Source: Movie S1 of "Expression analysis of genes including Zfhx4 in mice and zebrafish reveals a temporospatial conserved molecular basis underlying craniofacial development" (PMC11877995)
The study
The authors compare gene expression during craniofacial development in mouse and zebrafish embryos, test the function of one gene, Zfhx4/zfhx4, in both species, and trace cranial neural crest cells in zebrafish.

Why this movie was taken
It is part of the lineage tracing of cranial neural crest cells in live, anaesthetised, agarose-embedded sox10:Dendra2 transgenic zebrafish; no gene knockdown is mentioned for this movie. Dendra2 marks sox10-expressing cells in green; 405 nm light converts it irreversibly to red, shown here in magenta. At the 15-somite stage (ss), the left side of the region the authors call the prospective frontonasal prominence was photoconverted. Filming on a Zeiss LSM800 ran from 15 ss to 30 ss (24 hours postfertilization). Single panel, 45 frames; no clock or scale bar is visible, and frame interval and scale are not given. The caption says lateral view, but the frames look partly dorsal or oblique, so the exact orientation, and to some extent the match of file to caption, is unsure.

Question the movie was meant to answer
Where do the photoconverted cells go between 15 and 30 ss, and by what route?

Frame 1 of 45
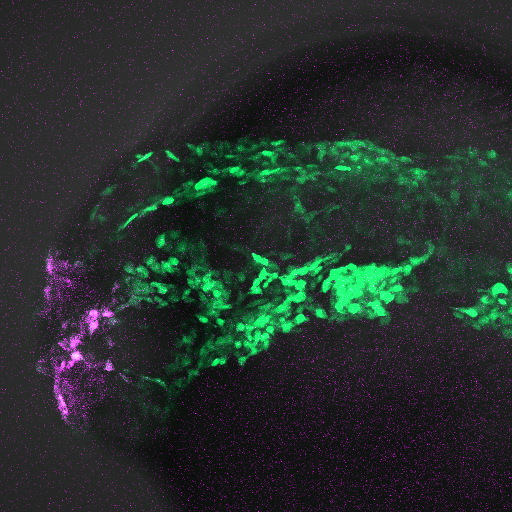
Cranial neural crest cells arise at the dorsal edge of the neural tube, become mesenchymal and migrate into the face and pharyngeal arches. In zebrafish generally, the most anterior crest moves around the eyes and forebrain to help build the anterior neurocranium, while more posterior streams fill the arches. Cells follow one another, neighbouring tissues and guidance cues, with inhibitory territories keeping streams apart.

At this stage migration is well under way. Unconverted sox10:Dendra2 cells line the dorsal neural tube, and others have gathered ventrolaterally: loose groups around the dark, rounded area that is probably the eye, a broad band behind it that is probably the mandibular stream, then a compact mass, probably hyoid, and a further group across a gap, probably post-otic crest. Thin processes extending from several cells fit a motile mesenchyme.

Converted Dendra2 is confined to the front of the head, so the label starts sharply localised. It marks a few compact, bright cells beside the presumed eye and fainter, diffuse patches that could be weakly expressing or out-of-focus tissue. Because conversion is irreversible, these cells and their daughters keep the mark, though division and protein turnover dilute it. The experiment asks whether they stay, spread around the eye or forebrain, or move toward the future mouth.

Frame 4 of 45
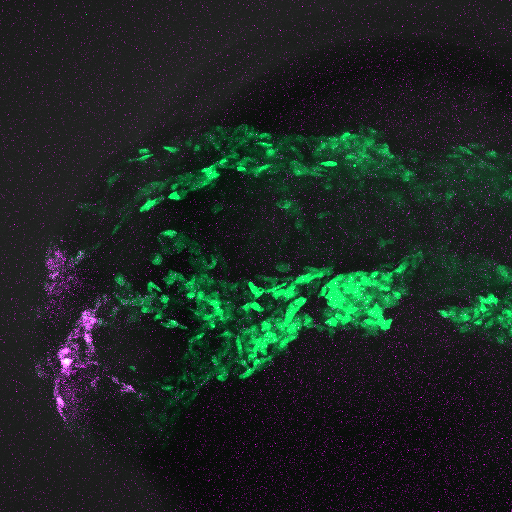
The converted crest is rearranging around the eye and has not left the front of the head. A small Dendra2-converted group, at first just beside the front of the presumed eye, has moved progressively backward along the eye's lower margin and now lies as a stretched pair or short file. The remaining bright cells have drawn from separate clumps into a thin, nearly continuous strand along the front of the eye. This suggests the eye surface is acting as a track, with cells probably crawling along its matrix while touching neighbours; some displacement could come from the eye itself growing and turning. The fainter anterior patches barely change shape, which fits non-migrating tissue better than crest, though that remains a guess.

Unconverted crest also advances: mandibular cells spread downward below and behind the eye, and the leading tip of the post-otic group edges forward. The hyoid mass stays compact and separate, so the streams do not mix. The branched cells over the side of the brain shorten their processes, or leave the imaged depth.

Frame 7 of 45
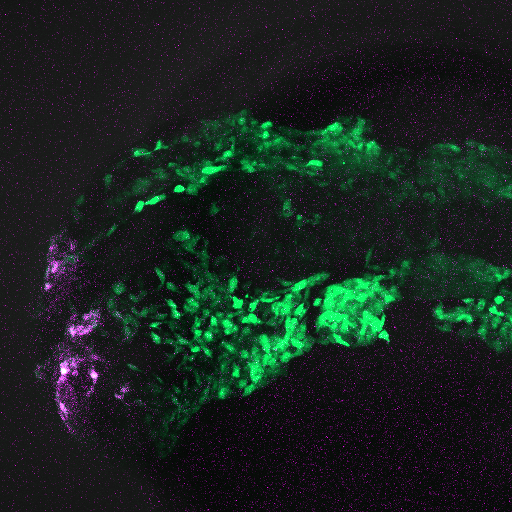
The converted crest stops behaving as one strand and breaks into smaller groups, while staying at the front of the head. By now a compact cluster near the top front of the presumed eye is separated from a lower group, where bright cells have come to lie around a dark centre, one of them on its rear side. Cells probably keep exchanging contacts as they crawl, so the file was temporary. The small group under the eye has shortened and rounded up without advancing further, so its backward movement has paused. In the upper anterior patch, discrete bright spots now stand out; this weakens my guess that it is non-migrating tissue, although a change in depth could also expose them.

Behind the eye, unconverted crest loosens into separate, variously oriented cells with gaps between them, consistent with mesenchymal dispersal. The hyoid mass remains compact, but a few edge cells extend pointed protrusions; its gap from the mandibular stream persists.

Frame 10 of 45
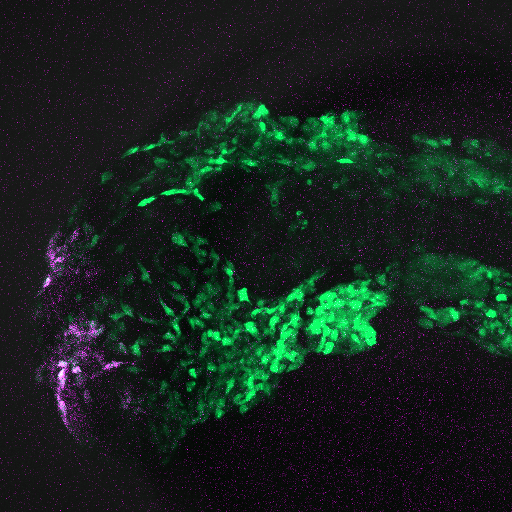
The converted crest is now sending cells backward from the front of the head, although most of it stays put. In the lower group, the cell on the rear side of the dark centre extends into a thin process pointing toward the unconverted crest, while its neighbours line up again as a strand along the front margin. The process lengthens over successive frames, which suggests a polarised cell exploring ahead of itself; whether its body follows isn't yet clear. The compact cluster above loosens into a broader, fainter patch, by dispersal or a change in depth. The group under the eye stretches, then fades, so its route is no longer certain.

Unconverted cells advance forward, narrowing the gap to the converted territory. Behind the eye, others join into a chain along the upper edge of the mesenchyme, probably linked by contacts. The mandibular stream spreads ventrally and the post-otic tip keeps moving forward. The hyoid mass shifts slightly forward and its gap from the mandibular stream narrows without obvious mixing.

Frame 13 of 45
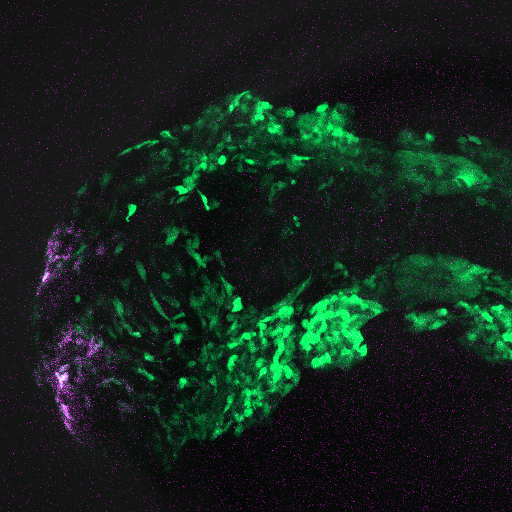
The unconverted crest around the eye and near side of the brain is now polarising and closing in on the converted territory, while the converted crest itself makes little net progress. Cells over the brain and beside the presumed eye have become spindle-shaped and lie roughly parallel, as expected for mesenchyme guided by a curved surface and its matrix. They now cover much of the eye's formerly bare dorsal part, and the foremost reach the rear edge of the converted group. In zebrafish generally, an early sox10-expressing wave wraps the brain-facing side of the eye by about 18 hpf (PMC7323998), which fits. The backward-pointing converted process shortens and fades without its cell body clearly following, so it was probably exploratory or left focus. The bright cells around the dark centre gather into one cluster, still joined to the strand along the front.

Over the brain, the long bright arc separates into two bodies; the front one shortens and moves forward, probably two cells losing contact.

The paired ovals further back, now better outlined, are probably sox10-expressing otic vesicles. They shift forward with the hyoid and post-otic crest, so part of the advance I attributed to migration may be whole-tissue movement. The hyoid–mandibular boundary stays sharp.

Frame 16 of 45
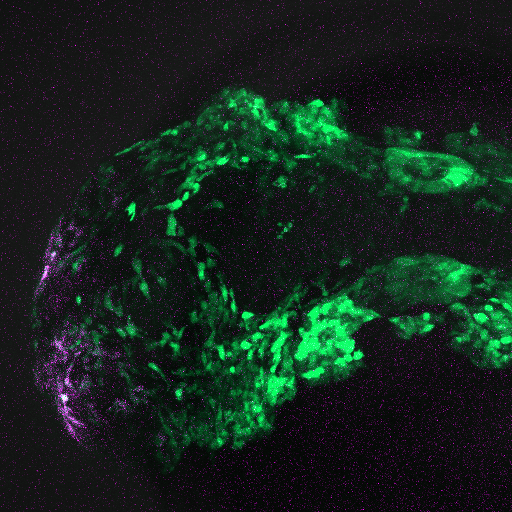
Unconverted crest is organising into chains along brain surfaces, while the converted cells still hold the front of the head. On the far side of the brain, a lone spindle cell is drawn into the line beside it. On the near side, cells line up into a beaded arc around the rear of a rounded lobe and nearly meet the first line at the dorsal midline. The lobe sits against the midline, with the eye further to the side, so it is probably brain, perhaps midbrain. The cells probably follow the matrix-rich groove behind it while keeping contact with one another.

In the converted group, the brightest cell slides ventrally along the front strand, whose lower end splays into fine processes, so cells there are probably probing toward the ventral side. Faint converted cells also lie slightly further back under the eye, suggesting slow spread by that route. The upper patch resolves into elongated cells, further weakening my non-migrating reading.

The hyoid mass develops a dimmer centre, as expected if crest wraps a mesodermal core, which is known in zebrafish arches. One presumed otic vesicle now shows a dark interior within a bright wall, supporting that identification.

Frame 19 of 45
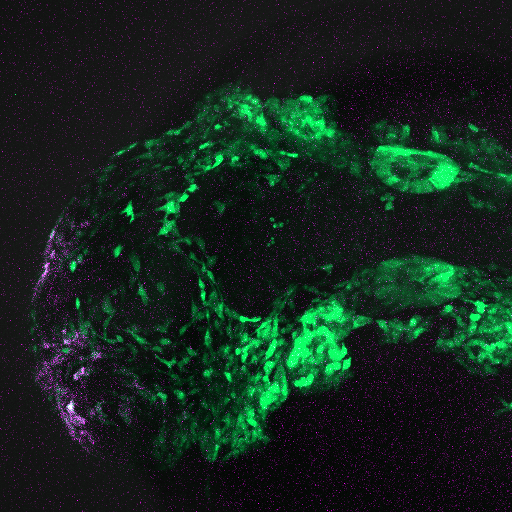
The head is shortening as the crest links up along the brain. The presumed otic vesicles, the hyoid crest and small cells over the hindbrain all shift forward, the vesicles furthest, while the front of the head nearly holds still. The hyoid mass moves ventrally at least as far as it moves forward, so the arch is also extending over the yolk. In zebrafish generally, ear and eye draw closer as the head straightens, so tissue movement probably carries much of this crest passively. The small group below the near vesicle closes on the hyoid's trailing tip until they almost touch.

At the dorsal midline, behind the rounded brain lobe, far- and near-side unconverted chains now nearly join through a cluster of branched cells. They could belong to the later sox10-expressing group known to gather beside the diencephalon and midbrain at 18–22 hpf before entering the eye (PMC7323998). Behind it, a compact cell flattens along the brain margin, suggesting strong adhesion to that surface.

The converted crest remains at the front. Its brightest cell slips slightly further ventrally and backward, the splayed processes become less distinct, and a second bright cell stands out near the dark centre. Faint converted cells persist under the eye without clear advance. Unconverted spindle cells lie between the upper and lower converted groups, so the populations may be starting to mix.

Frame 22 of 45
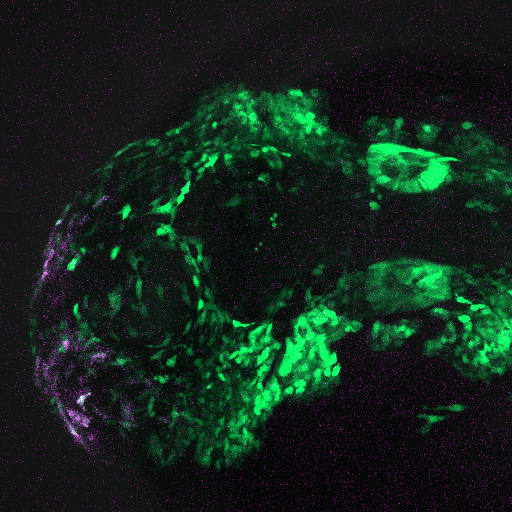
Crest around the head stays largely in place, but a few sox10-expressing cells outside the streams now migrate fast. A branched cell enters over the yolk, ventral to the post-otic crest, and by now two spindle-shaped cells lie well forward of that spot. They outpace the otic vesicles, so they are actively crawling; pigment-cell precursors are one possibility.

The slit between mandibular and hyoid crest becomes a clear, slanting cleft, probably unlabelled pouch endoderm keeping the streams apart. The group below the near vesicle stays separate from the hyoid tip, so the closing gap I noted has not become contact.

At the dorsal midline, the branched cluster stretches out above a more compact cell, suggesting remodelling contacts rather than a fixed bridge. Over the forebrain, a compact cell on each side of the midline has become brighter with Dendra2. Their mirror positions suggest a paired structure such as the olfactory placodes, where sox10-reporter cells are known to brighten from about 24 hpf (PMC3601810), though that is a guess.

Converted crest remains frontal. A bright cell, possibly the former brightest one, now lies slightly further back and looks forked, consistent with probing; converted and unconverted cells still adjoin. The small ring-like bodies over the hindbrain are probably fragments or engulfed material, not crest cells as I assumed.

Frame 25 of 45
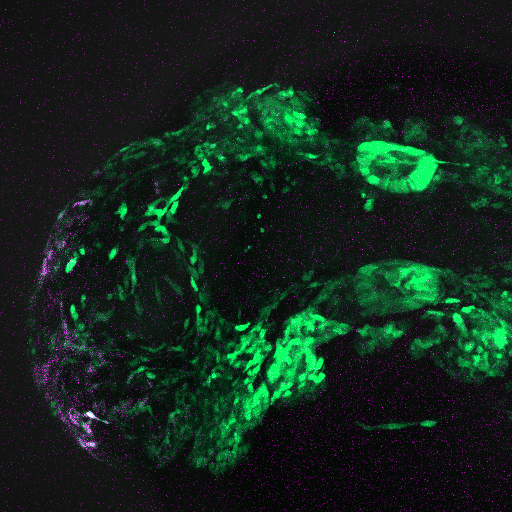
The converted crest now edges ventrally along the front of the head and still does not spread far back. Its lower bright cells slip down the front margin; the brightest first compacts, then extends a thin process backward while its body keeps its ventral position. This is probably a cycle of retraction and repolarisation, so the process shows probing, not yet a backward route. The upper converted patch stays frontal.

The ventral spindle cells, previously bunched, draw out into a long, thin file with a tapered leading end, advancing several times farther than the otic vesicles. This confirms active, persistent crawling; their identity remains uncertain.

Ahead of the near vesicle, faint unconverted cells sharpen into slender, roughly parallel strands between the brain margin and the hyoid crest. They could be crest or glial precursors aligning along a forming ganglion or nerve, though this movie has no neural marker. The vesicles and hyoid mass keep shifting forward together, and the cleft still separates hyoid from mandibular crest.

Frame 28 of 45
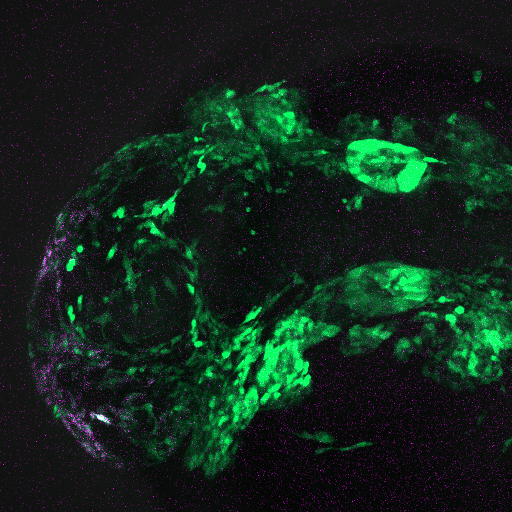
The brightest converted cell acts on its probing but keeps only part of the ground. Its body slides backward along the line of its earlier process by about a third of an otic vesicle's length within two frames, then recoils more than half that distance and becomes a short spindle. The process therefore preceded a real backward step, but a largely reversed one, perhaps because its new front gripped weakly. Below it, bright clumps draw out into a thinner strand along the ventral front margin, while the upper patch stays frontal.

Unconverted cells align too. The compact cell on the brain margin stretches and turns parallel to the strands ahead of the near otic vesicle, probably guided by a shared substrate.

The ventral file separates into two spindle cells that still advance together, far faster than the vesicles, so their migration doesn't depend on lasting contact. On the far flank, another isolated cell enters as a spindle, moves forward and then rounds up, suggesting that such wanderers are bilateral. The hyoid–mandibular cleft persists.

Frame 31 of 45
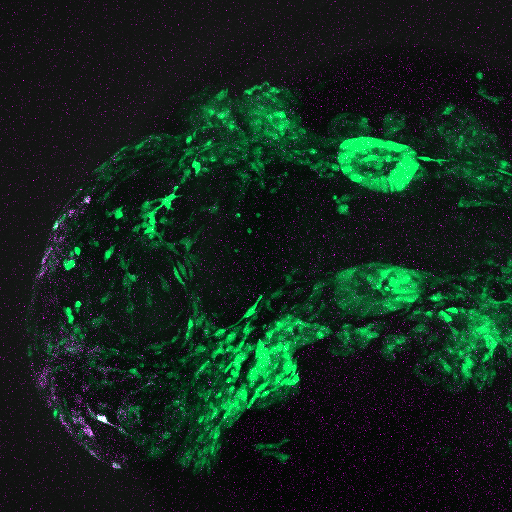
The converted crest holds its frontal territory but probes its edges. The brightest cell turns and compacts without much net movement, then extends a fine process backward again, so its earlier step has not become sustained migration. A distinct converted cell now marks the ventral end of the strand and another the upper edge of the upper patch, which could be early spreading or a change in depth.

In the hyoid crest, rounded cells along the ventral edge elongate into parallel, pointed strands slanting toward the mandibular cleft. Probably they are polarising together along the arch surface as it grows out; the cleft remains.

The cell on the brain margin draws out into a long spindle with processes at both ends, consistent with anchorage to a shared substrate.

The ventral wanderers keep advancing far faster than the otic vesicles. The rear one catches up, and both shorten and fork side by side, as expected of cells resampling direction while crawling. On the far flank, another spindle appears near the rounded wanderer.

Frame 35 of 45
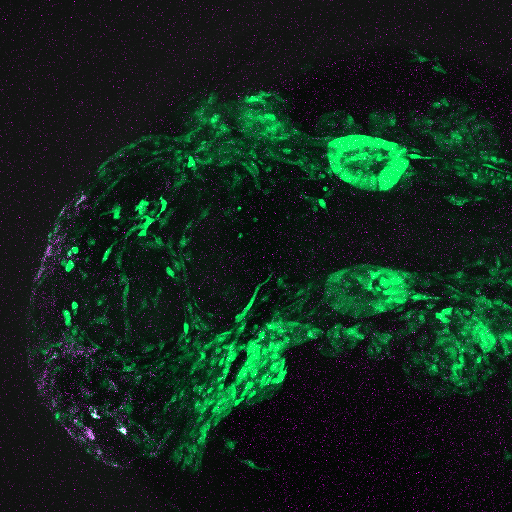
The brightest converted crest cell has probably just divided. It shortens and thickens, then two similarly bright bodies appear side by side and separate, one higher toward the front and the other more ventral and further back. Each carries roughly half the earlier signal and their sum stays about the same, as division predicts; two cells that had been pressed together would do likewise, whereas a hidden neighbour emerging should have added signal. Division would add labelled cells while diluting each cell's mark; the converted territory itself stays frontal.

At the dorsal midline above the brain, the branched unconverted cluster withdraws its long arm toward the compact cell, while a spindle cell ahead of it sends a slender strand back to the cluster, so this network is still remodelling.

The ventral wanderers reach the hind edge of the mandibular stream, where the leader compacts and slows, perhaps through contact with the arch; the follower trails a long tail. On the far flank, forked spindles keep crawling forward quickly.

Beside the far otic vesicle, one clump I called fragments becomes a branched, shape-shifting cell, so at least that one is alive, perhaps a phagocyte or a motile crest cell. The hyoid–mandibular cleft opens into a lens-shaped gap.

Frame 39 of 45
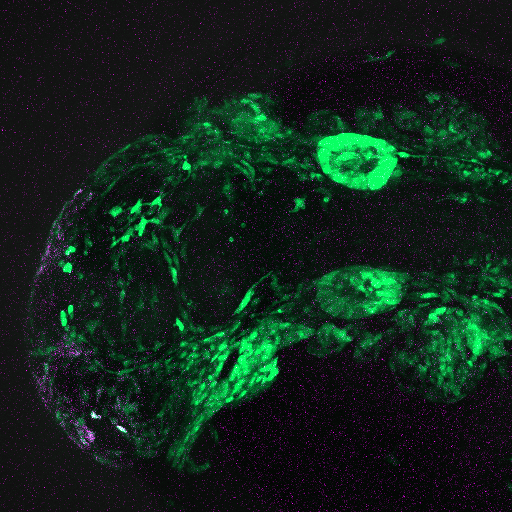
The converted crest makes no lasting backward progress after its probable division. The rear bright body ventures briefly further back, returns, and flattens into a thin bar, so the two end nearly as far apart as before and neither daughter, if that is what they are, has yet set off. The converted territory remains frontal.

The branched cell beside the far otic vesicle changes shape repeatedly and moves forward more than twice as far as the vesicle, so it crawls actively. A small round body touches it, then can no longer be told apart, which hints at engulfment. Migrating zebrafish crest is known to clear dead cells, so phagocyte and crest cell need not be alternatives.

The ventral wanderers reach the mandibular stream's tip, where fine curved processes now hug its hind edge. They probably use the arch surface as a substrate, while far-flank spindles keep advancing.

At the dorsal midline above the brain, the branched cluster first extends a long arm again, then opens into a mesh of linked cells. The hyoid–mandibular gap narrows but persists.

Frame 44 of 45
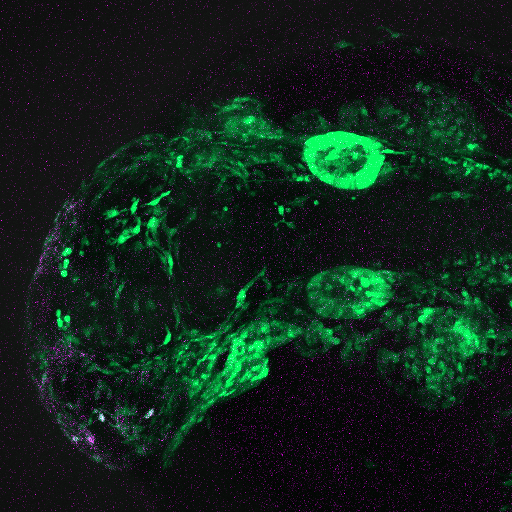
The converted crest finally sends one cell backward. Of the two bright bodies that probably arose by division, the rear one first holds still, then moves back and somewhat dorsally along the lower part of the eye region, fastest at the end, while its partner shifts much less. Their gap widens by about 60%, so the pause I described was temporary and the pair has separated. The other converted cells remain frontal, so near 30 ss the detectable label is still mostly anterior, with a few cells spreading backward.

The mandibular stream tapers to a narrow point as the curved processes at its tip disappear. The ventral wanderers have probably merged with it or left focus; the far-flank spindles still crawl forward. The hyoid mass moves forward with the otic vesicles, and the cleft persists.

The branched cell by the far vesicle extends new arms but now advances little more than the vesicle does, so it is mainly probing. Nearby, a fine, straight process ahead of the vesicle, glimpsed faintly before, becomes clearer and is possibly neuronal or glial.

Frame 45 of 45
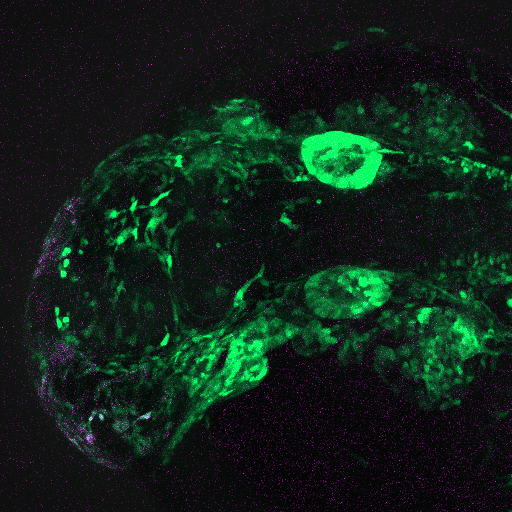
By the end of filming, the converted crest remains mostly frontal, and its rear bright cell has not continued backward. That cell stretches into a slender spindle while its centre slips slightly forward, a little more than the surrounding head tissue moves, so it is recoiling or reaching forward rather than being carried. Its partner draws out forward into a small arch with two bright parts, so both are reshaping with little net travel. The backward step was probably one bout of stop-and-go crawling. Over the whole movie, the label therefore spreads locally, along the front margin toward the ventral side and a little backward, without a detectable long-distance stream. More than four fifths of the converted signal has faded by now, by bleaching, dilution, turnover or changing depth, so weakly marked cells could have gone unseen.

The branched cell beside the far otic vesicle shifts its body into the fork of its former arm and thickens there, as expected when a crawling cell follows an anchored protrusion, so my "mainly probing" was too narrow. Two small round bodies beside it are no longer distinct; engulfment is possible, but so is loss from focus. The hyoid–mandibular arrangement does not visibly change.

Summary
Cranial neural crest cells crawl as a mesenchyme, guided by neighbours and surfaces, while the growing head carries them. If frames are evenly spaced between 15 and 30 ss (about 16.5–24 hpf), each interval is roughly 10 minutes.

Early on (frames 1–10, about 1.5 h), unconverted crest spread around the presumed eye and into the mandibular stream, while converted cells rearranged at the front of the head. In frames 13–22 (2–3.5 h), spindle-shaped unconverted cells covered the eye's dorsal part, reached the converted territory and formed chains around a rounded brain lobe, meeting near the dorsal midline. A cleft, probably pouch endoderm, separated mandibular from hyoid crest. The presumed otic vesicles and hyoid crest moved forward together, so part of the apparent migration was tissue movement.

In frames 25–35 (4–6 h), bright converted cells slipped ventrally; one stepped backward, partly recoiled and probably divided. In frames 39–45 (6.5–7.5 h), one of the resulting pair moved back, then stopped. The mandibular stream narrowed ventrally, and the converted domain stayed mostly frontal.

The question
The movie answers this partly. Most detectable converted label remains at the front of the head (frames 1, 13, 22, 35 and 45). The centre of the lower group shifts ventrally along the front margin by about half an otic vesicle's length, and a few cells spread a short way backward below the eye (frames 22–45, clearest at 44). I saw no long-distance converted stream, and unconverted cells come to adjoin and perhaps mix with the labelled group.

Converted signal falls by more than four fifths, and it also fades in the paper's two maxillary movies, so later routes rest on a few bright cells and weakly marked migrants could be missed. Cells also change depth, and the early group under the eye fades around frame 10, leaving only faint cells there. The upper patch ends up on the far side of the midline, so conversion may not have been confined to the left. The view is oblique, and filming ends before skeletal fate is visible.

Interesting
1. Isolated sox10-expressing spindles crawl forward over the yolk ventrally (frames 20–39) and on the far flank. The ventral pair moves five to six times as fast as the otic vesicles until it reaches the mandibular stream, where it slows sharply. They could be pigment-cell precursors or late crest. Active migration is fairly certain, identity is not. Test: photoconvert single cells, follow them to differentiation, and stain for mitfa.

2. A branched cell beside the far otic vesicle crawls and reshapes (frames 35–45) as small round bodies nearby disappear. It might be crest engulfing debris, or a macrophage that has taken up Dendra2. Confidence in engulfment is low, because focus loss could explain it. Test: thin-section imaging with mpeg1 and apoptosis reporters.

3. Unconverted Dendra2 rises about threefold relative to converted Dendra2 in the labelled territory (frames 1–45). New synthesis would mean cells still express sox10; faster fading of the converted form and mixing with unconverted cells are alternatives. Confidence is moderate to low. Test: measure both forms per cell over time, alongside sox10 in situ hybridisation.

4. Compact, strongly Dendra2-positive cells gather at mirror positions over the forebrain, from about one per side to small clusters (frames 13–44). They may be olfactory: sox10-reporter cells there brighten as they become microvillous neurons (PMC3601810), although a later study traces these to preplacodal ectoderm rather than crest (PMC5749950). Confidence in the identity is low. Test: follow them to about 36 hpf with a trpc2b reporter.

